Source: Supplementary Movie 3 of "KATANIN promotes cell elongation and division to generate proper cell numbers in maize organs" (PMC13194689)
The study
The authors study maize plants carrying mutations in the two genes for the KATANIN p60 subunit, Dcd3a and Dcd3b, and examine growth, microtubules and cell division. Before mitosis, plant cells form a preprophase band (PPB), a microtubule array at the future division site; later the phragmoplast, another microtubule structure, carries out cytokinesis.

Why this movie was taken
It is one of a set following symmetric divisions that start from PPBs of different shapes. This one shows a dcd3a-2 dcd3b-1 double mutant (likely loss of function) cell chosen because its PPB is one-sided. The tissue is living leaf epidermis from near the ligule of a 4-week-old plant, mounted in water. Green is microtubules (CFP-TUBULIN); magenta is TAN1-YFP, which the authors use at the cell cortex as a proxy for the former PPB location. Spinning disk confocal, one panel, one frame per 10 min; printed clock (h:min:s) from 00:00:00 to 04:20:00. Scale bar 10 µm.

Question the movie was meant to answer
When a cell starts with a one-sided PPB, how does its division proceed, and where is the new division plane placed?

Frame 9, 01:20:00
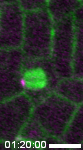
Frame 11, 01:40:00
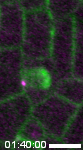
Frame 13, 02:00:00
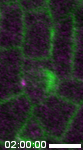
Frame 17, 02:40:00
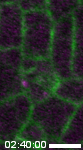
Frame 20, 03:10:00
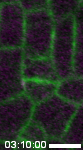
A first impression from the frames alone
The phragmoplast finishes on the TAN1-marked side first, and its free edge then crosses to a flank where no TAN1 is ever detected. Seen: by 01:40 CFP-TUBULIN is nearly gone beside TAN1, leaving one crescent that crosses the cell, stalls at the far cortex about 02:10-02:20 and disassembles. A nearly straight line spans the cell from 03:10. No YFP patch appears at the arrival site before, during or after contact. Known: in maize dcd1 mutants TAN1 can accumulate anew where misplaced plates fuse (PMC11234383). Inference: the attached edge or cell geometry can steer the free edge without a local TAN1 mark. The missing recruitment may mean that the phragmoplast did not deliver TAN1 here, or that the signal lay below detection or at another depth.

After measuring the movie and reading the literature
Half-marked cell still builds a nearly straight wall
In one maize cell whose division site was marked on only one side, the wall-building machinery cleared from the marked side first, then moved slowly to the unmarked side and finished a nearly straight wall, while the marker protein was not detected there in the plane shown.

What cannot be tested comes first: one plane, one marker and one one-sided cell (1 of 1 movie). What guides the free edge, and whether TAN1 lies at another depth, are untested.

A plant cell usually rings its future wall with microtubules, leaving TAN1 as a cortical label. This katanin-mutant cell made the ring on one side only. The observation holds. TAN1 is one spot on the left wall, 7.8-57 SD above controls to frame 21. The phragmoplast forms close to it; tubulin beside the spot collapses between 01:20 and 01:50 while the right side fills. The remaining crescent moves about 3.75 um in 50 min, abuts the right cortex at 02:10-02:30 and fades; a line spans the cell by 03:10. The 'stall' is ordinary disassembly on arrival.

No TAN1 is detected at the landing site. Scaled copies of the real spot are recovered at 10% strength in the frame 11-20 average and at 40% in every single frame; the real flank scores 1.1 SD. Against this, the flank box reaches 3-4 SD in four single frames and 3.0 SD in the frame 1-7 average, though no group average exceeds the control maximum and those averaged maxima lie inside the cell. A weak early mark or a brief patch is not excluded. The same channel shows a weaker second spot in Movie 2, TAN1 at the upper landing site in Movie 4, and two spots in wild-type Movie 1; the full combination appears in 0 of these 3.

The plate is not exact: it begins about 0.9 um above the TAN1 centre and divides my hand-drawn cell outline 57:43.

The authors report 7/7 one-sided cells properly oriented, show this cell in Fig. 5f and tabulate its class as slow. They do not describe the order of arrival or the missing recruitment. One-wall-first phragmoplasts are known in Arabidopsis. The nearest paper finds that in asymmetric divisions the unmarked end goes astray, 6/6 and 2/2. In dcd1, misplaced plates gain TAN1 in 22/22 cells, but only 36/50 and 31/46 do so in two other settings, so one cell without it is not surprising.

The first reader's inference that the attached edge or geometry steers the free edge is possible but untested. An off-centre start can explain the order by distance, and an attached edge is not sufficient in the asymmetric divisions. What remains new is small: a time course with a detection limit in one symmetric cell, and an uncontrolled hint that the plate ends near an existing wall junction. Z-stacks of further one-sided cells would decide both.

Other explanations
Rivals (a)-(c) are compatible with the best explanation, so the figures do not sum to 100.
(a) TAN1 or residual PPB on the far flank at another depth, about 35%. For: single displayed plane; 2 um steps when stacks were taken. Against: nothing detectable in ten averaged frames while the crescent sits at that cortex in focus. Untested. 
(b) Weak or transient TAN1 below detection, including a weak early mark, about 30%. For: 10-30% single-frame patches would often be missed; frames 1-7 average 3.0 SD; fading. Against: those maxima lie inside the cell and do not exceed the highest control box. 
(c) The order of arrival reflects only an off-centre start, about 50% as a contributor. For: 10-90% span x 26-43 at frame 9 in a cell about x 23 to 57; the paper finds nuclei closer to PPB accumulation. Against: nothing measured here. 
(d) Generally slow expansion after katanin loss, about 15% as sole cause. For: this edge is slow. Against: the paper's mutant mean (0.30 um/min) equals wild type (0.31); my single-edge rate may not be defined as theirs is. 
(e) Display artefact, under 5%.

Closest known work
Nearest: PMC13615675 (opened), same mutant and markers, asymmetric divisions. Same: one-sided TAN1 and a phragmoplast always directed to it. Differs: the unmarked end is misoriented (6/6 subsidiary, 2/2 guard-mother precursor cells); it notes that incomplete PPBs do not misorient symmetric divisions. 
PMC11234383 (opened): 26/33 cells with undetectable TAN1 misoriented, so about 7/33 did not. Differs: TAN1 accumulates after contact in 22/22 time-lapse dcd1 cells, 36/50 dcd1 add1 telophase cells, 31/46 chlorpropham cells. 
PMC5443160 (opened): Arabidopsis katanin mutant with incomplete PPBs; phragmoplasts reaching one wall first with stable contact are described, also in wild type. Differs: no TAN1. 
Search entries only, not opened: PMC13539979, PMC4813286. 
Left as new: in one symmetric cell, the time course of one-directional arrival at an unmarked flank with a measured limit on TAN1 there.

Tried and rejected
Could not be run: depth, second marker, edge cutting, other one-sided cells, geometric prediction. Hidden far-side TAN1: searched in single frames and averages with spike-ins for frames 11-20; not detected above the limit, with some 2-4 SD excursions reported above. Bleed-through would add rather than hide signal. Duplicates, saturation and drift do not explain the result. 'Stall' as an arrest: rejected. Exact bisection and exact landing on the TAN1 centre: not supported by my measurements (57:43 areas; 0.9 um offset). One literature search on four-way-junction avoidance gave no direct test.

